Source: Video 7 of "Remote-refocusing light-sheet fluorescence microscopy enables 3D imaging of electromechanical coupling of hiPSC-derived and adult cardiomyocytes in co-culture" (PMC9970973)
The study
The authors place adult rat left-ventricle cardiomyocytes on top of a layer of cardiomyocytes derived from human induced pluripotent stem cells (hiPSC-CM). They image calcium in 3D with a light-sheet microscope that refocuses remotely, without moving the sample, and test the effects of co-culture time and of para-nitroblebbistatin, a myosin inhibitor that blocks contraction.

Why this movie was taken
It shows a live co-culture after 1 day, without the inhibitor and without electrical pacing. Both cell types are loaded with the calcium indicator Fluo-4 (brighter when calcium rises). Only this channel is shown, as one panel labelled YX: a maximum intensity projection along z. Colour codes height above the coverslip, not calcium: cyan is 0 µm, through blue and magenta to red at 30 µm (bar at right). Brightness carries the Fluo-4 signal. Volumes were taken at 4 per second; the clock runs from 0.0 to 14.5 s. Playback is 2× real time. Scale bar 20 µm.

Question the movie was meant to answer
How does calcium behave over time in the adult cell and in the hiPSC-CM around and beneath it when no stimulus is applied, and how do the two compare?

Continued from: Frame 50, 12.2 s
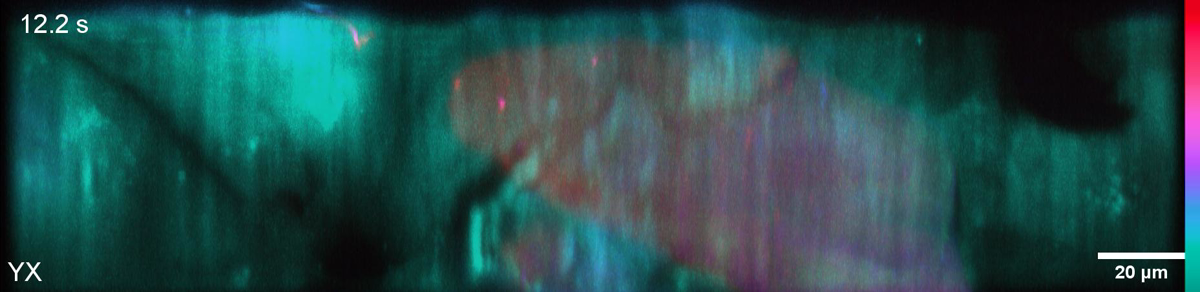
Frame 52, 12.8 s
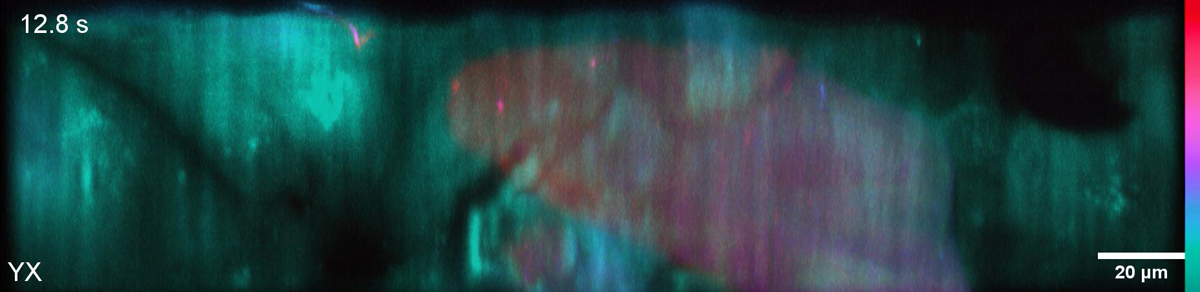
The hiPSC-CM turn from release to net calcium removal in their third beat. Fluo-4 around the lacy patch falls in both volumes, first at 12.5 s, and the patch's jagged outline reappears while the higher-lying signal beside it fades. Decline begins about 0.75 s after the upstroke was first seen, within one volume of the earlier beats.

A column-like region near the isolated speck dims less than its surroundings, consistent with a slowly draining probable nucleus.

The layer's contraction peaks near 12.5 s at the speck beside the adult cell's lower end, and the adult cell's blunt end and specks shift outward together by roughly half a micrometre, while specks near the lacy patch stay put. As in the earlier beats, this favours a passive tug over shortening. The adult cell's body loses low-lying glow as the layer clears, yet its own higher-lying signal does not fall with it and remains about 5% above its level before the beat. It therefore still shows no beat-like transient, but its baseline is creeping upward.

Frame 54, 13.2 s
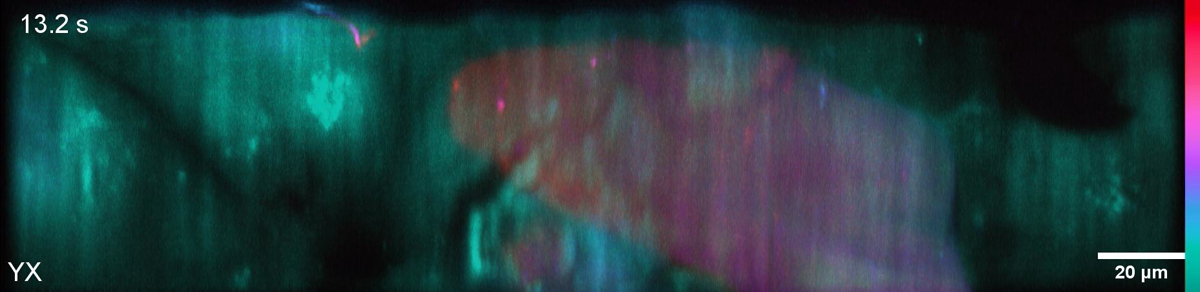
The hiPSC-CM keep pumping calcium out of the cytosol, and about 1.5 s into the third beat they are well into relaxation but not yet at rest. Fluo-4 around the lacy patch falls in both volumes, and the patch's cleft and central gap reappear at the same stage as in the second beat. Three similar declines suggest that slow removal by SERCA and the sodium–calcium exchanger is a lasting property of these cells. The diastolic level has nevertheless crept up by roughly 5–10% from one beat to the next, so a slow gain in resting calcium, or a change in the dye under illumination, cannot be excluded.

The probable nucleus dims too but stays brighter than the cytoplasm between it and the patch, as expected if it drains by diffusion.

The adult myocyte shows no transient. The round-edged glow beneath its upper border weakens with the layer, while its own higher-lying signal holds at about 15% above its level at the start. The layer speck beside its lower end is sliding back, and the adult cell's blunt end and specks have begun to return with it, by 0.1–0.2 µm, as passive recoil predicts.

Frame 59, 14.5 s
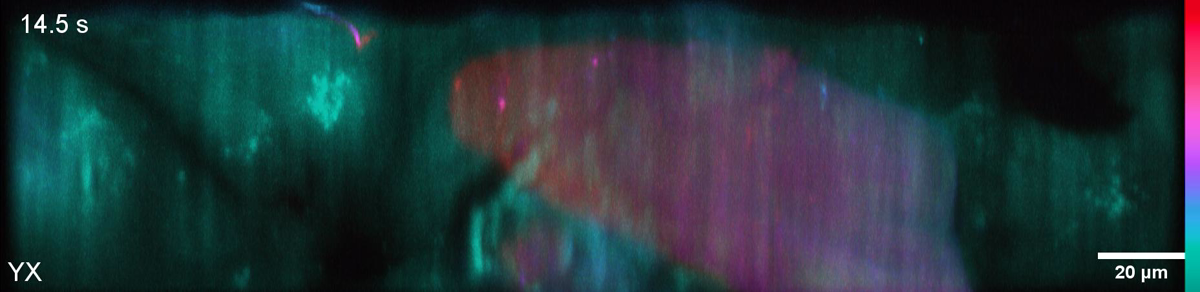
The hiPSC-CM drain the slow tail of their third beat and, nearly three seconds after the upstroke, are close to diastole again. Cytoplasmic Fluo-4 around the lacy patch sinks gradually, and the patch's gaps sharpen while its lobes stay brighter than at the start, as expected of organelles that have kept calcium or dye. The probable nuclei fade as their calcium equilibrates with the cytosol. All three beats share this long tail, consistent with slow SERCA and exchanger removal.

The adult myocyte shows no transient to the end. Its blunt end and specks complete their return by about 13.8 s, in step with the layer speck beside them, so passive recoil holds for this beat too. Its higher-lying signal does not recover: it ends about 15% above its starting level, after a gradual climb. Resting calcium may be rising, or light may be changing the dye.

Across three spontaneous layer beats, the adult cell's higher-lying signal rose by only about 5% each time, no more than in the nearby high-lying fragment. Effective electrical coupling is therefore not evident after one day, but weak coupling that stays below threshold, or an adult cell that cannot be excited, would look the same without pacing.

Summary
The hiPSC-CM layer beats on its own, while the adult rat myocyte above it shows no clear transient. Upstrokes appear at about 0.8, 6.0 and 11.8 s, roughly 11 beats per minute; allowing for scan timing, both intervals are near 5.5 s. Each upstroke reaches all cells of the layer within one volume, and the straight edge of the rise at 6.0 s follows the scan rather than cell borders, so the layer fires nearly together. Calcium peaks about 0.5–0.75 s later and takes about three seconds to return. Channel-triggered store release with sparse T-tubules, followed by slow SERCA and sodium–calcium exchanger removal, would explain this course. No calcium ramp is visible before a beat.

The adult cell's higher-lying signal rises only about 5% with each beat, as does a high-lying fragment beside it, so scattered layer light is enough to explain it. Unlike the fragment, the adult cell also brightens gradually, by about 15% over the movie. With every beat, a low-lying speck beside its lower end slides nearly 1 µm, and about a quarter second later the adult cell shifts the same way by roughly 0.5–0.7 µm, then recoils. The contracting layer probably drags it.

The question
The movie answers the question partly. Without stimulation, the hiPSC-CM produce three slow, broad transients, whereas the adult cell shows no comparable transient or wave. The upstrokes at 0.8, 6.0 and 11.8 s and the decline at 7.2 s show the contrast; 0.0, 11.5 and 14.5 s show the layer at or near rest. The measure can detect a firing adult cell: in the study's day 0 recording, an adult cell brightens about 1.8–2-fold within one volume. The study labels this co-culture as undergoing synchronized spontaneous transients; here only the layer clearly does. A very small adult transient hidden in the 5% change cannot be excluded, nor can the movie separate missing junctions from subthreshold coupling or an unexcitable cell. Four volumes per second limits detection of sparks and firing order, and one adult cell over three beats is a small sample.

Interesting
First, the lacy hiPSC-CM patch brightens with the first beat and stays about 30% brighter while the cytoplasm nearly empties; fainter clusters gain in steps with later beats, although isolated specks dim. Mitochondria or reticulum may be keeping calcium. The diastolic floor of the layer and the adult cell's resting signal climb too, and both cell types also brighten slowly in the day 0 recording, so light-induced stress or dye change is a serious alternative. Confidence is moderate; organelle-targeted calcium sensors, uniporter block and lower light doses would test this.

Second, two oval regions flanking the patch fill and clear late in all three beats. They are probably nuclei: nuclear calcium is similarly delayed in human stem-cell-derived ventricular myocytes (PMC6466844). Confidence is moderate; a nuclear stain with faster imaging would test it.

Third, layer contraction precedes the adult cell's shift, suggesting mechanical attachment before effective electrical coupling. In the companion recording with a membrane dye, layer points beneath the adult cell draw together as its body lifts about 1 µm and its raised tip dips. Confidence is moderate. Para-nitroblebbistatin should abolish the movement while preserving layer transients; cadherin and connexin-43 staining, dye transfer, and pacing the adult cell would separate adhesion, coupling and excitability.

